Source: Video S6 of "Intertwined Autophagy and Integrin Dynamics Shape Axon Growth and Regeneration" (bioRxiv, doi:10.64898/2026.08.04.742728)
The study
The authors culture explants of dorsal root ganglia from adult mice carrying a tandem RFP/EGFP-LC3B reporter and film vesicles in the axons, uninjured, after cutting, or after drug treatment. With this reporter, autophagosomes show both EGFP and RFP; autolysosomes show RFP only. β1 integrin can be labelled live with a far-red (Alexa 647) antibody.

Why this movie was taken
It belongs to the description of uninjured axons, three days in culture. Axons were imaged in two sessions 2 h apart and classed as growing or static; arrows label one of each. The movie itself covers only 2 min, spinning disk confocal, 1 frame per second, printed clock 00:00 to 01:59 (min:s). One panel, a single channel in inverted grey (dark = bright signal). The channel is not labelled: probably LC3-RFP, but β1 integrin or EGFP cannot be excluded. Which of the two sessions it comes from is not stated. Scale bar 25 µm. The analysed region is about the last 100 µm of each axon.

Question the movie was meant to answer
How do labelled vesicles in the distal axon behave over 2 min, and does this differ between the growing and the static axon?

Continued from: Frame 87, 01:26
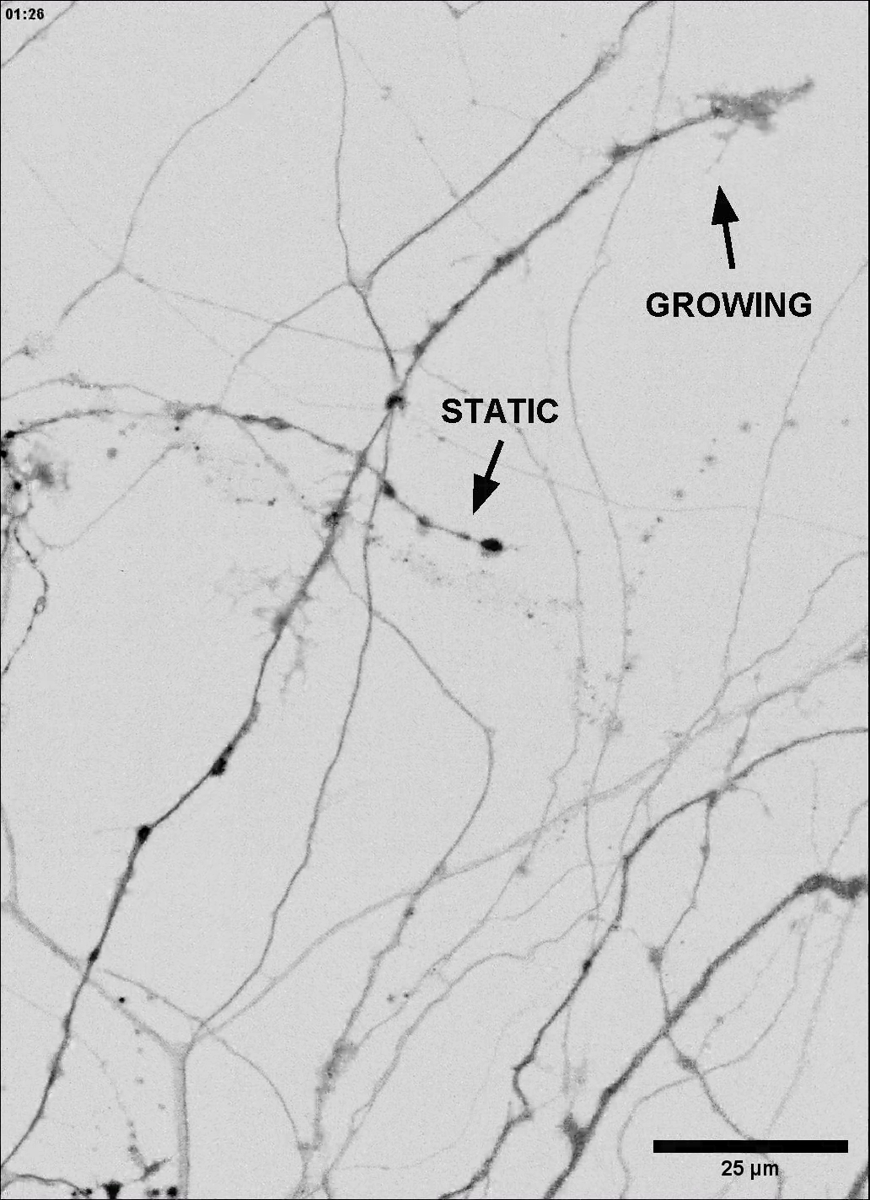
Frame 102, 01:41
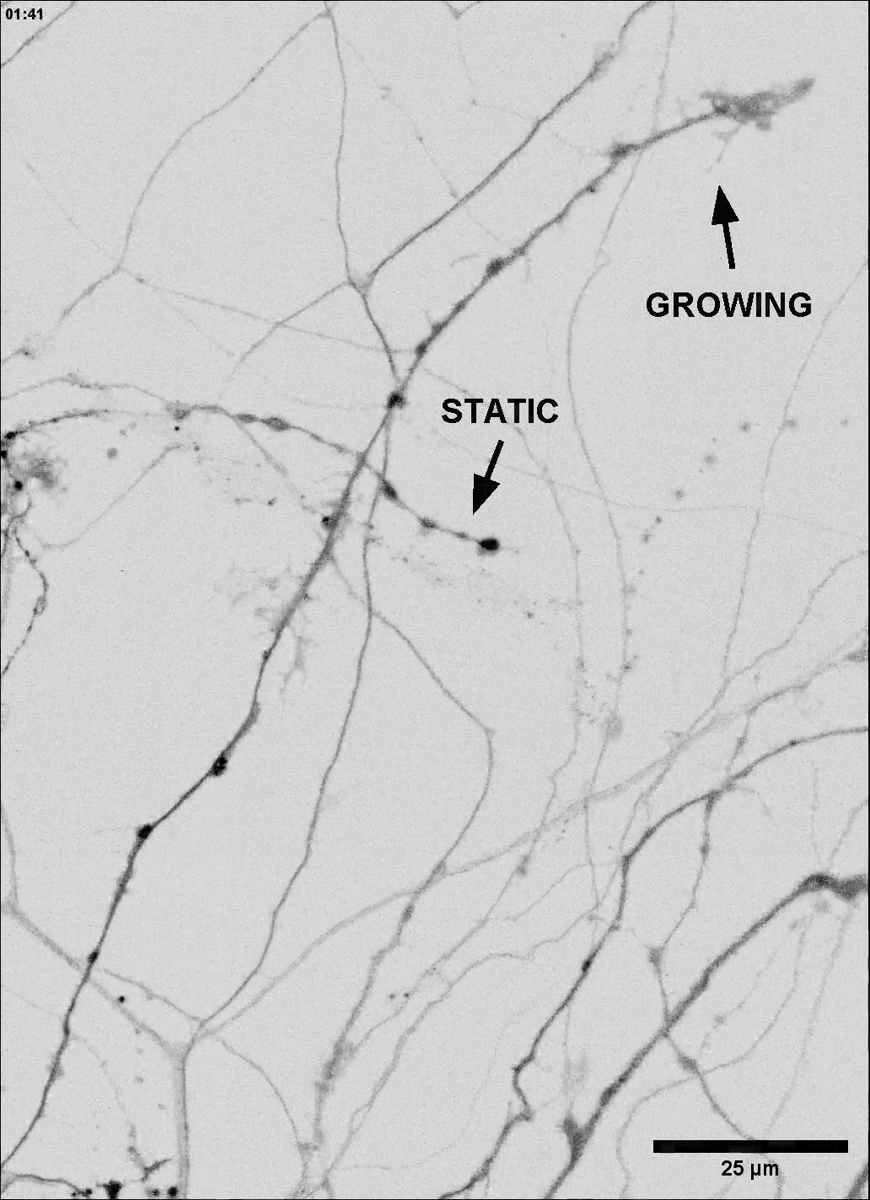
The growing axon resumes somaward transport after another pause, so cargo waits at preferred sites along the shaft and then leaves quickly. The diffuse load that had slowed beside the fine side protrusions stays there until about 01:39. It then draws out as a compact spot that covers about 3 µm in 2 s, near 1.6 µm/s, fast but within dynein's range. The swelling just proximal to the crossing meanwhile thins, leaving a small, stationary dense spot at the shaft's edge, possibly tethered or outside the axon.

Near the tip, the growing axon also sends cargo outward. A spot that had lingered where another thin neurite crosses the shaft, about 8 µm behind the growth cone's neck, sets off at about 01:31. It runs 4-5 µm toward the cone in 4 s, probably on kinesin, and is lost close to the neck by about 01:38, so it may deliver membrane or degradative organelles to the cone. One swelling farther back compacts and slips about 1 µm proximally. The cone's neck does not advance.

The static axon's bulb becomes slightly rounder but stays in place; a bead behind it slips almost 1 µm tipward, so retention still fits, with local movement.

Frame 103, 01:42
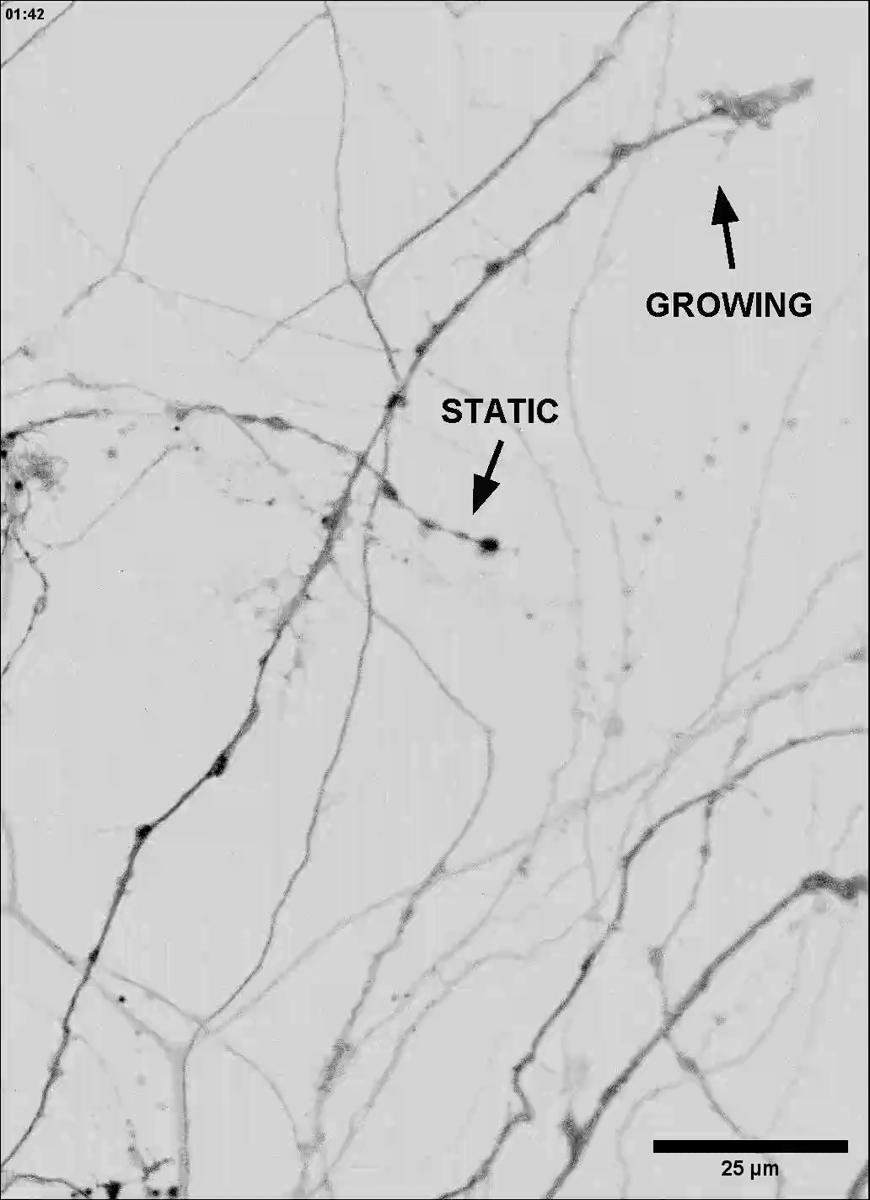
The growing axon changes only slightly over this single second. The compact spot that had left the site of the fine side protrusions creeps at most about 0.5 µm farther somaward, so its fast run is slowing. A small bulge appears on the soma side of the more distal dense store, possibly an organelle starting to leave, though one frame cannot show that it moves. The swellings nearer the tip, the other store and the growth cone's neck hold their places.

The static axon keeps its terminal bulb and beads, which adds little to the case for retention over so short a time. The side protrusions and thinnest neighbouring neurites look fainter and smoother, but this happens across the whole field at once and reflects image compression, so it is not evidence that they retracted or lost label.

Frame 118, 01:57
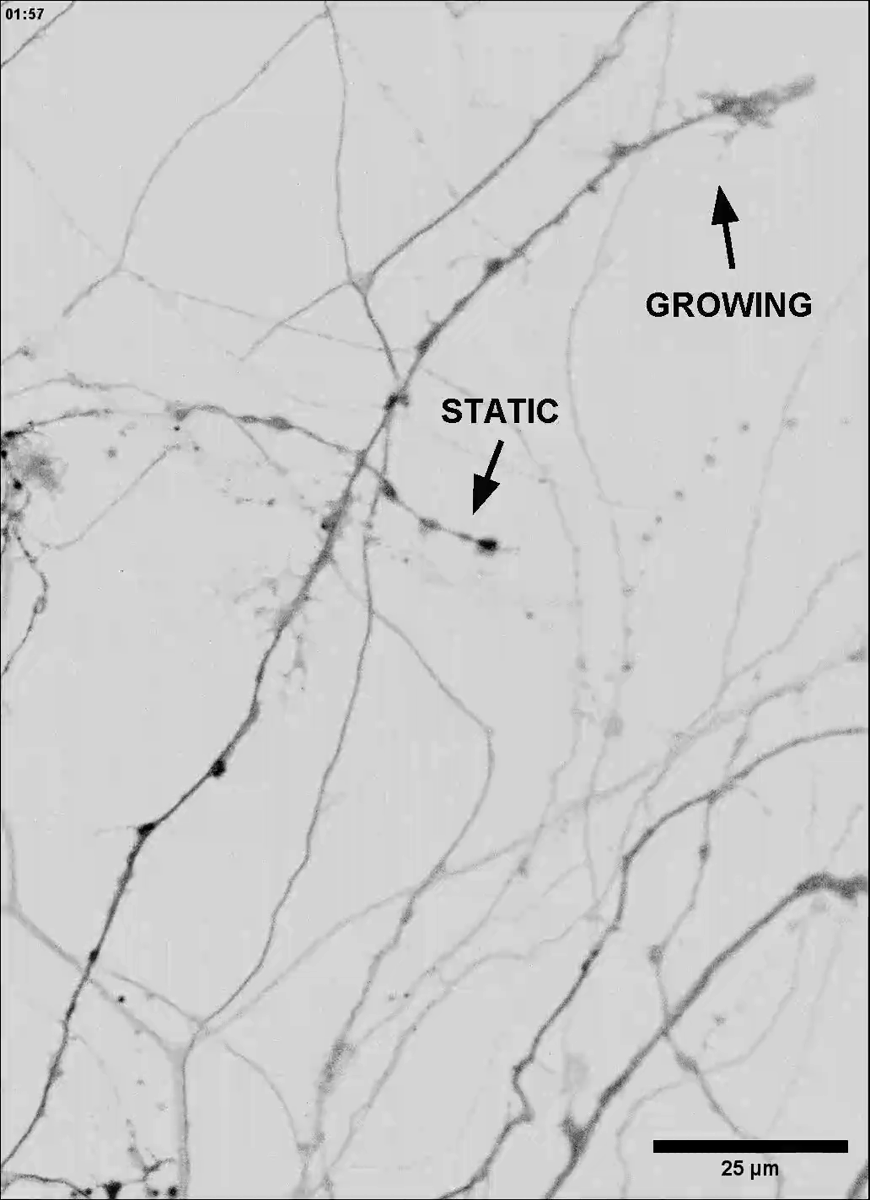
The growing axon passes cargo somaward between its two dense stores, more than 100 µm behind the tip. A small punctum leaves the more distal store at 01:42-01:43, crosses the roughly 10 µm gap at 1.0-1.3 µm/s, probably on dynein, and by 01:50 has joined the store closer to the soma. At about 01:53 a small spot appears on that store's soma side and moves 2-3 µm farther by 01:57, so the punctum may have passed through or displaced another organelle. These stores therefore act as exchange points, releasing organelles as well as capturing them. One channel cannot show whether anything fused.

The compact spot beyond the fine side protrusions rocks by 1-2 µm, stays near its place until about 01:56, and then stretches about 1 µm somaward. Behind the stores, the load that had been coming tipward halts at about 01:52 and backs up slightly, as if opposing motors were balanced. The growth cone's neck does not advance.

The static axon's bulb flattens slightly but keeps its place and most of its load, again favouring retention with local reshaping.

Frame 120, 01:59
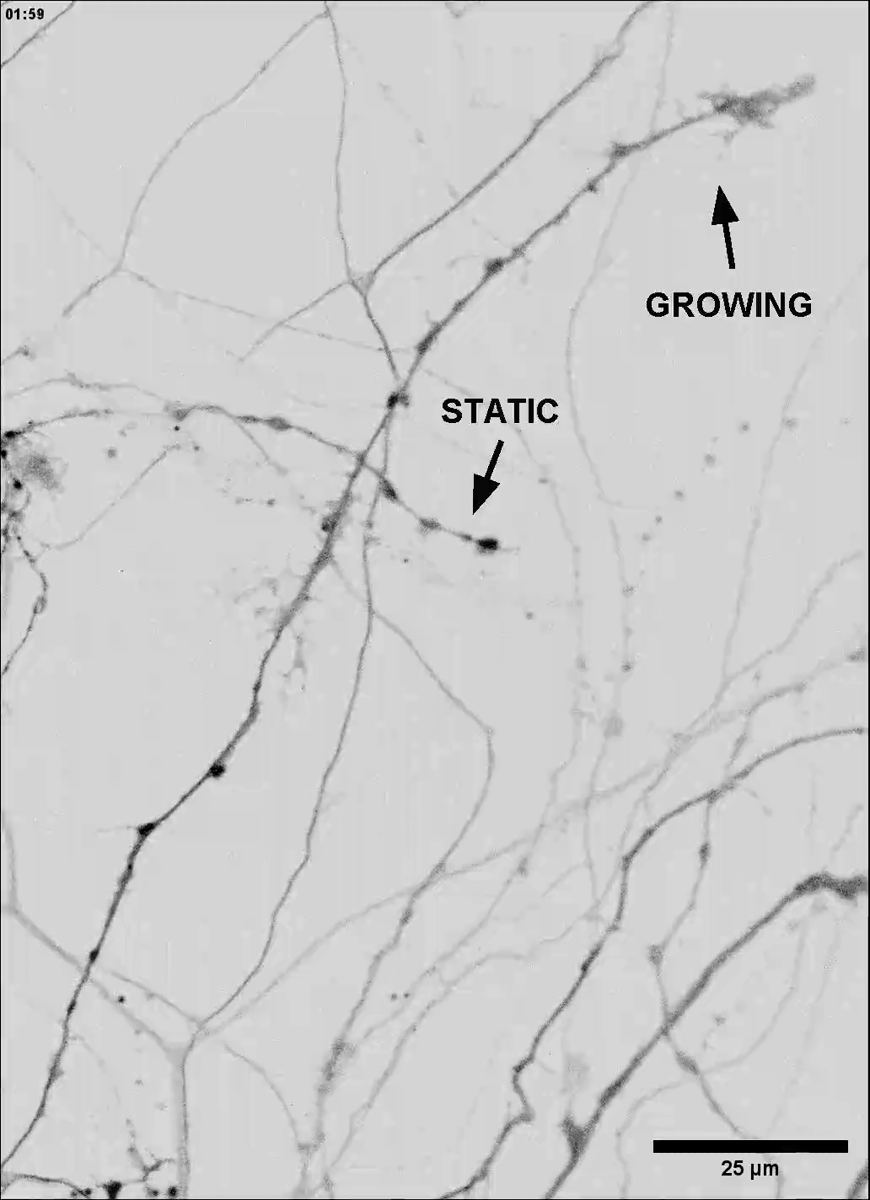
The growing axon is still moving small cargo somaward as the movie ends. Over these 2 s the compact spot beyond the fine side protrusions, which had begun to stretch, condenses again about 1.5 µm closer to the soma, toward the more distal of the two dense stores. A small spot behind the other store also advances about 1.5 µm somaward. Both move near 0.8 µm/s, as dynein cargo would. The stores, the swellings nearer the tip and the growth cone's neck hold their places.

The static axon keeps its terminal bulb and beads without visible change. Over the 2 min, the growing axon showed repeated cargo runs in both directions, while the static axon showed mainly local reshaping and one small spot moving back and forth far behind its tip. That fits cargo retention at a stalled tip, though small vesicles could be hidden by its bright beads. With one axon of each kind and one unidentified channel, the movie cannot show whether stalled transport causes or follows arrested growth.

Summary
These axons exchange membrane cargo between tip and soma, with dynein probably pulling it inward and kinesin outward. Cargo travels in short bouts between stores along the shaft. In the growing axon, a dense packet moved somaward at about 0.35 µm/s from 00:15 to 00:30 and broke into lagging pieces by 00:45. Two smaller loads passed the contact with a thin neighbouring neurite and the crossing with the static axon (00:09-00:50). A faster spot went on at about 1 µm/s past the side protrusions to a store (00:59-01:24), and a diffuse load followed, pausing there until 01:39.

Tipward runs of 4-5 µm occurred close to the growth cone (00:09-00:13, 01:31-01:35). Farther back, one store crept tipward by about 6 µm, mostly by 01:11, then stopped near a bend. Small cargo ran tipward between stores in two bouts (00:07-00:12, 01:06-01:16) and somaward at 01:42-01:50.

The growth cone remodelled its pale compartments, and label reached 2-3 µm further into its leading fringe, mostly by 00:45. The static axon held its bulb and reshaped its beads.

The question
Partly. Within about 100 µm of its tip, the growing axon moved several loads somaward and sent two runs toward the cone. The static axon kept its terminal bulb, its beads slipped by 1 µm or less, and only one small spot, about 60 µm behind the tip, moved back and forth (00:02-00:31). That favours more transport in the growing axon and retention in the static one.

A companion movie (Video S5) shows the same field with the growing tip about 90 µm farther back and the static tip within about 1 µm of its place, so this is probably the later session. The static bulb was fainter there, although labels in the two sessions cannot be compared exactly; this also fits accumulation.

The comparison is weak. There is one axon of each kind, and only about 65 µm of the static axon is in view. Bright beads may hide small vesicles, the field pales by up to half, and later frames lose faint detail. The single unidentified channel cannot distinguish autophagosomes from autolysosomes or integrin vesicles.

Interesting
1. The growing axon's proximal store moved tipward and stopped near a bend, while the next store stayed almost fixed (00:00, 01:11, 01:59). Bends may trap cargo where microtubules are disordered. The movement is clear; the trapping is a guess. Test: image microtubules and lysosomes together, and map stopping sites against curvature.

2. The diffuse load waited at the fine side protrusions (01:26-01:39), exactly where the growth cone lay in the companion movie. The protrusions are probably its remnants, and such old cone sites may keep a cytoskeleton that slows cargo. The overlap is clear; the effect on transport is a guess, because a faster spot passed the site. Test: follow one axon continuously and map pauses against former cone positions, with actin and microtubule markers.

3. A row of puncta crosses the substrate without an obvious shaft and holds its place throughout. In the companion movie a continuous axon runs along the same path, so the row is probably what remained after that axon degenerated or retracted. The match in position is strong; which process removed the shaft is unknown. Test: use a membrane dye, adhesion markers and time-lapse over several hours.

